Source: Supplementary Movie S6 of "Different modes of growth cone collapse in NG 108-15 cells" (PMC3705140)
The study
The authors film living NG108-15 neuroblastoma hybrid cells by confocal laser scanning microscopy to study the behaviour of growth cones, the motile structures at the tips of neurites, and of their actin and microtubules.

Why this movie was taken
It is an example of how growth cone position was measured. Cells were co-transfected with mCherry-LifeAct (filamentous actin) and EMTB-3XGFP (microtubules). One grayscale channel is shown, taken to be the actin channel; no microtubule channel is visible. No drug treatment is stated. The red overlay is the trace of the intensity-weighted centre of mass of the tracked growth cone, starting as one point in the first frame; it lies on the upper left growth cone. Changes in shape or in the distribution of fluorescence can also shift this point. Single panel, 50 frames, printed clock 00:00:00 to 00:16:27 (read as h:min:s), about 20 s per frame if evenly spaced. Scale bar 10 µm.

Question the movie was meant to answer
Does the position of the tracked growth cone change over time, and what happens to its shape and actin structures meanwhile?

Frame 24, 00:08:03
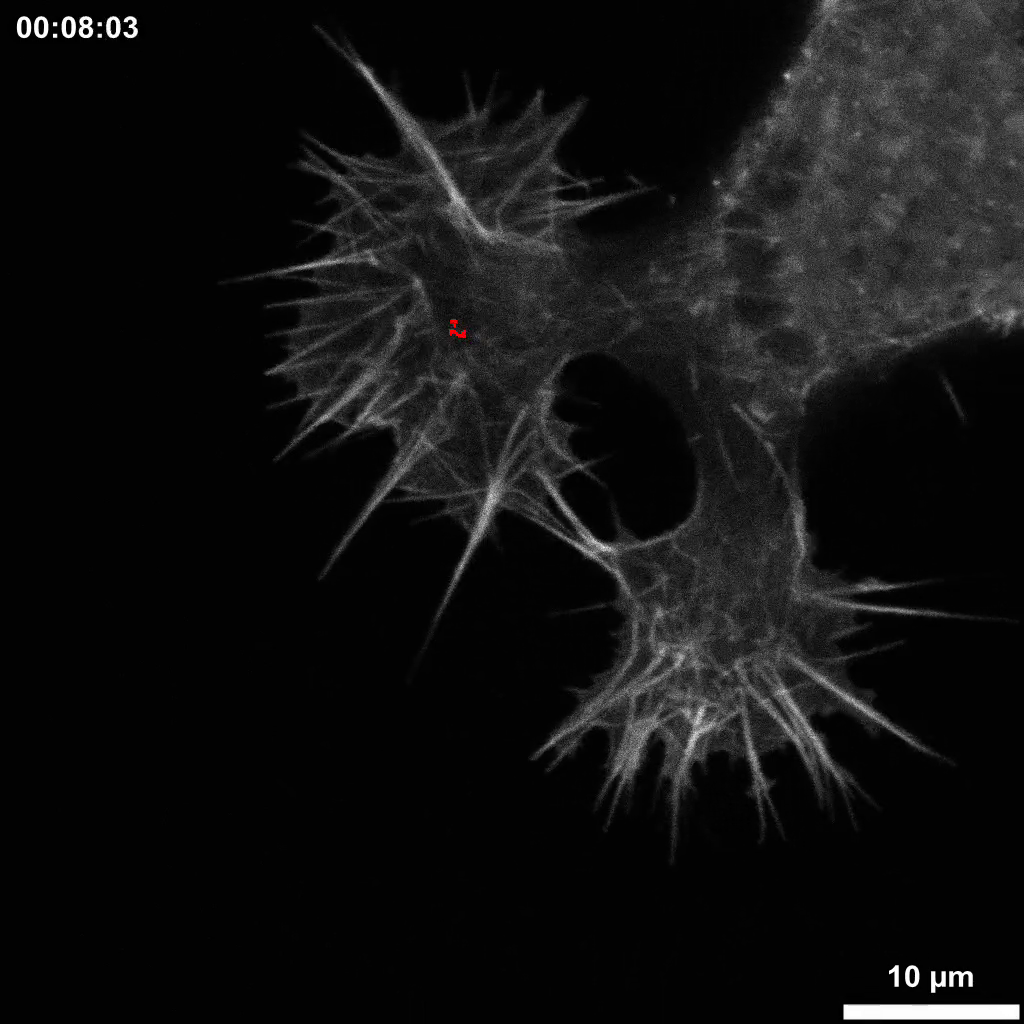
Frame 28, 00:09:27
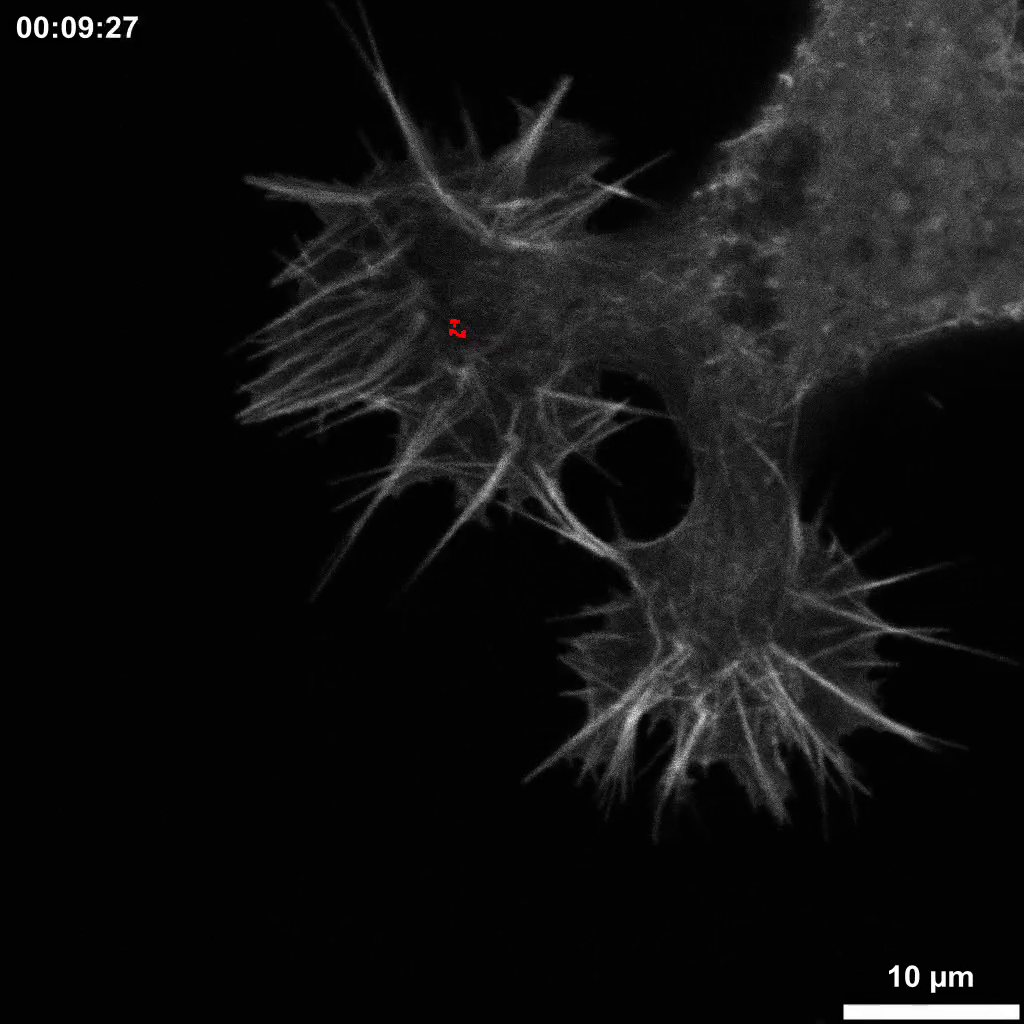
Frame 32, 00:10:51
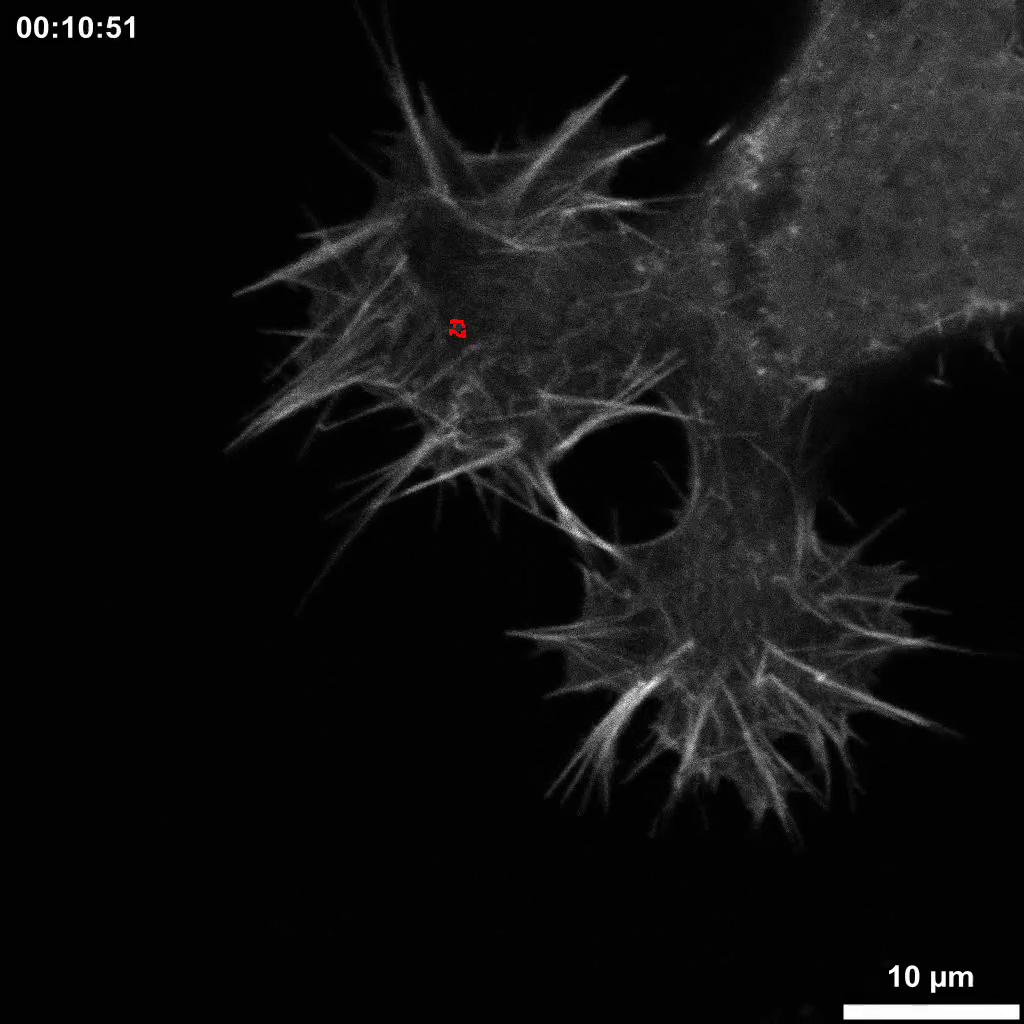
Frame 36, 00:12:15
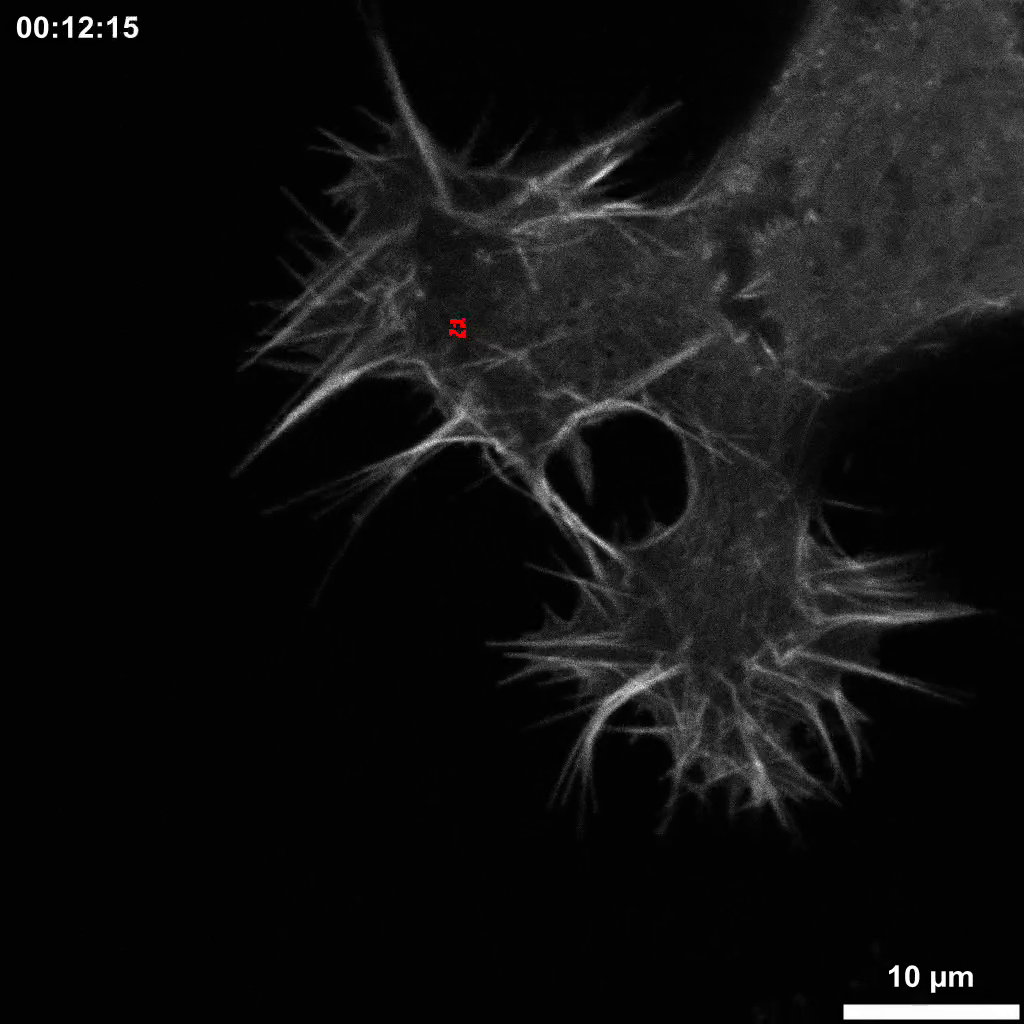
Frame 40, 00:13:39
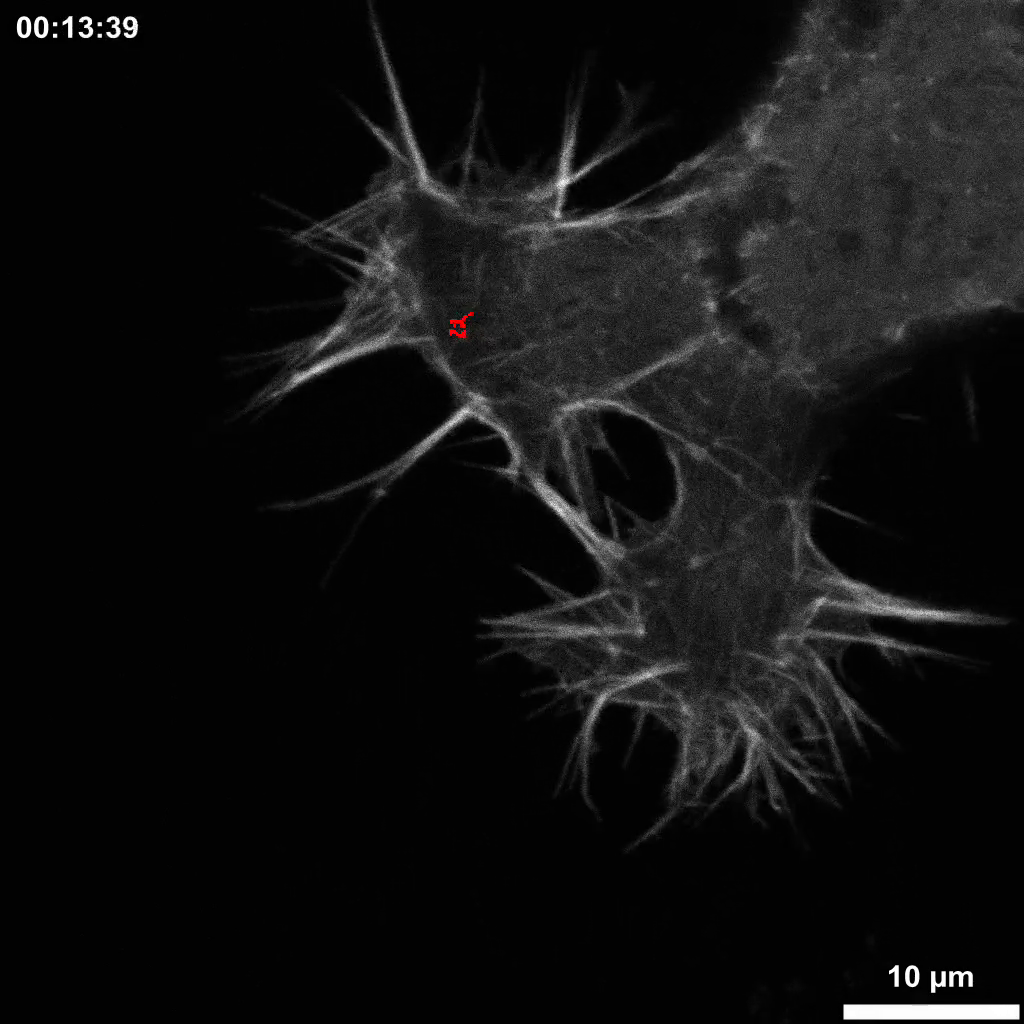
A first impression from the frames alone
Filopodial bundles bend at their roots and become continuous with edge cables along the broadened neurite. Seen: the thick far-flank bundle acquires a bent root running along the neurite (frames 22-28). Its bend then lies several micrometres nearer the distal corner by frame 29, while the inner part becomes a long curved edge line. A second bundle repeats this from frame 39: an upright shaft meets a bright edge cable at a sharp, nearly right-angled corner, which shifts roughly 1 µm distally by frame 44 and then holds. On the sister-facing side, bundle roots also open into arcs continuous with the linking cable. The notes treat these bends separately. Together they suggest that radial protrusive bundles are recycled into tangential, probably contractile, cables. Such recycling of filopodial bundles into contractile bundles has been proposed in other motile cells. Conversion here is inference, because overlap of separate bundles could look continuous.

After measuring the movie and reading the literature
Bent actin bundles line up as edge cables
In one collapsing growth cone, finger-like actin bundles kink, swing and line up along the edge, as the source paper already describes; in the clearest case here, the bent bundle appears to include part of a neighbouring bundle.

When a growth cone's fan collapses, its radial actin bundles must go somewhere. The first reader saw two far-flank bundles bend at their roots and become continuous with edge cables, and proposed recycling of protrusive bundles into contractile ones. What decides that claim cannot be tested here: there is no marked actin, no myosin, no force and only one optical plane.

The geometry is partly as described, in one cone. In the far-flank case, 1 event of 1, a neighbouring filopodium is already sharply kinked at frames 20-21, with a turn of about 55 degrees and an inner limb of about 3.8 um running toward the neurite. Its apex then approaches the thick bundle's foot by frame 24 (by eye). The path between them turns in opposite directions at frames 20-23 and bends once at frame 25, and the limb is 2-4 fold dimmer than the shaft at frames 22-24. This suggests that the 'bent root' is at least partly the neighbour's limb. Three things speak against it: no clear gap was measured, the brightness step mostly disappears by frames 26-27, and a diffuse edge band and the thick bundle's own root strands lie in the same place. The reported shift of several micrometres is largely a hand-over between a lower and an upper bend.

The second corner is real. Between frames 39 and 48 its shaft turns 39 degrees, and the corner moves 1.1 um by frame 44, then holds to within 0.1 um. But the cable was there before the upright shaft, so this is better called a hinge than a repeat of root bending. By eye the shaft appears as a stub first, as in S5, but measured length did not confirm this. On the sister-facing side, whole filopodia seem to lie down on the edge.

The broad idea, filopodial bundles ending along the edge, is the source paper's own result, fold collapse, shown in Figs 4c, 6 and 7, with S6 named as an example. Folding was seen in 2 of 2 other fold-collapse movies and not in 2 of 2 pull-retraction movies. A growing cone, S3, also has a flank bundle, so it is not unique to collapse. Filopodia turning into myosin arcs is known in B16F1 cells, and basal kinks are known in growth cones.

What is left is small: one possible end-to-end alignment of two bundles, not shown to be a join. Photoactivated actin and z-stacks at the junction would settle it.

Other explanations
(a) One bundle bends at its root and becomes the cable. For: smooth path from frame 24-25, no clear gap, similar signal on both sides at frames 26-27; the neighbour does kink by itself. Against: limb predates the bend and is 2-4 fold dimmer at frames 22-24. About 0.2 as the sole account of the far-flank bend.
(b) Overlap of bundles at different heights. For: single plane; Fig. 6 legend says shafts leave the plane, and in S5 a stub at frames 20-22 is a long shaft at 24. In this movie the shaft also looks like a short stub at frames 36-38 by eye, but the measured length did not support that: 6.2, 6.4 and 5.1 um against 6.6 at frame 39, possibly because other bundles lie on the same line. Against: corner stays joined through a 39 deg turn. About 0.2 for the second corner.
(c) Edge cable assembled in place, with filopodia touching it. For: cable present before the upright shaft, and a diffuse edge band before frame 24. Against: filopodia are seen lying down on the flank. About 0.3 as a contribution.
(d) Drift or repeated frames: not supported.

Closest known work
PMC3705140 (source, opened): nearest. Same folding of filopodia into an actin frame at the edge, same cells; what is left as new is only the possible end-to-end alignment of two bundles, 1 event.
PMC2910478 (opened in passages): in B16F1 cells lateral filopodia gain myosin II from the base, merge and become actin arcs. Same: filopodial bundles become arcs. Differs: melanoma cells, lamellipodium present, myosin imaged.
PMC9068697 (opened in passages): neuronal growth cone filopodia kink near the base, a kink of about 90 deg in one tomogram, with cofilin-decorated actin. Same: basal kinks. Differs: linked to breakdown and searching, not to edge cables.
PMC8960877 (not opened, abstract opening only): filopodia twist, buckle and coil. A lead only.
Nemethova et al. 2008 was searched for and not found as a readable paper; known here only through PMC2910478.

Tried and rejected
Drift: registration 0.02 um or less, but it may lock onto gross shape. Repeated frames: only 49-50. Gap test: did not separate the bundles clearly. Signal-step test: positive at frames 22-24, mostly negative at 26-27; local depolymerisation could mimic a step. Automatic trace of the neighbour failed at frames 22-24, so those positions are by eye. A total rotation of 66 deg from frame 36, given in an earlier draft, was dropped because frames 36-38 fit poorly. Shaft length did not confirm a stub-to-long change at frames 36-39. No kymograph along the bent path was made: unmarked bundles at 21 s steps would not show filament passage. Other movies were judged by eye on sampled frames, without the path measurement.

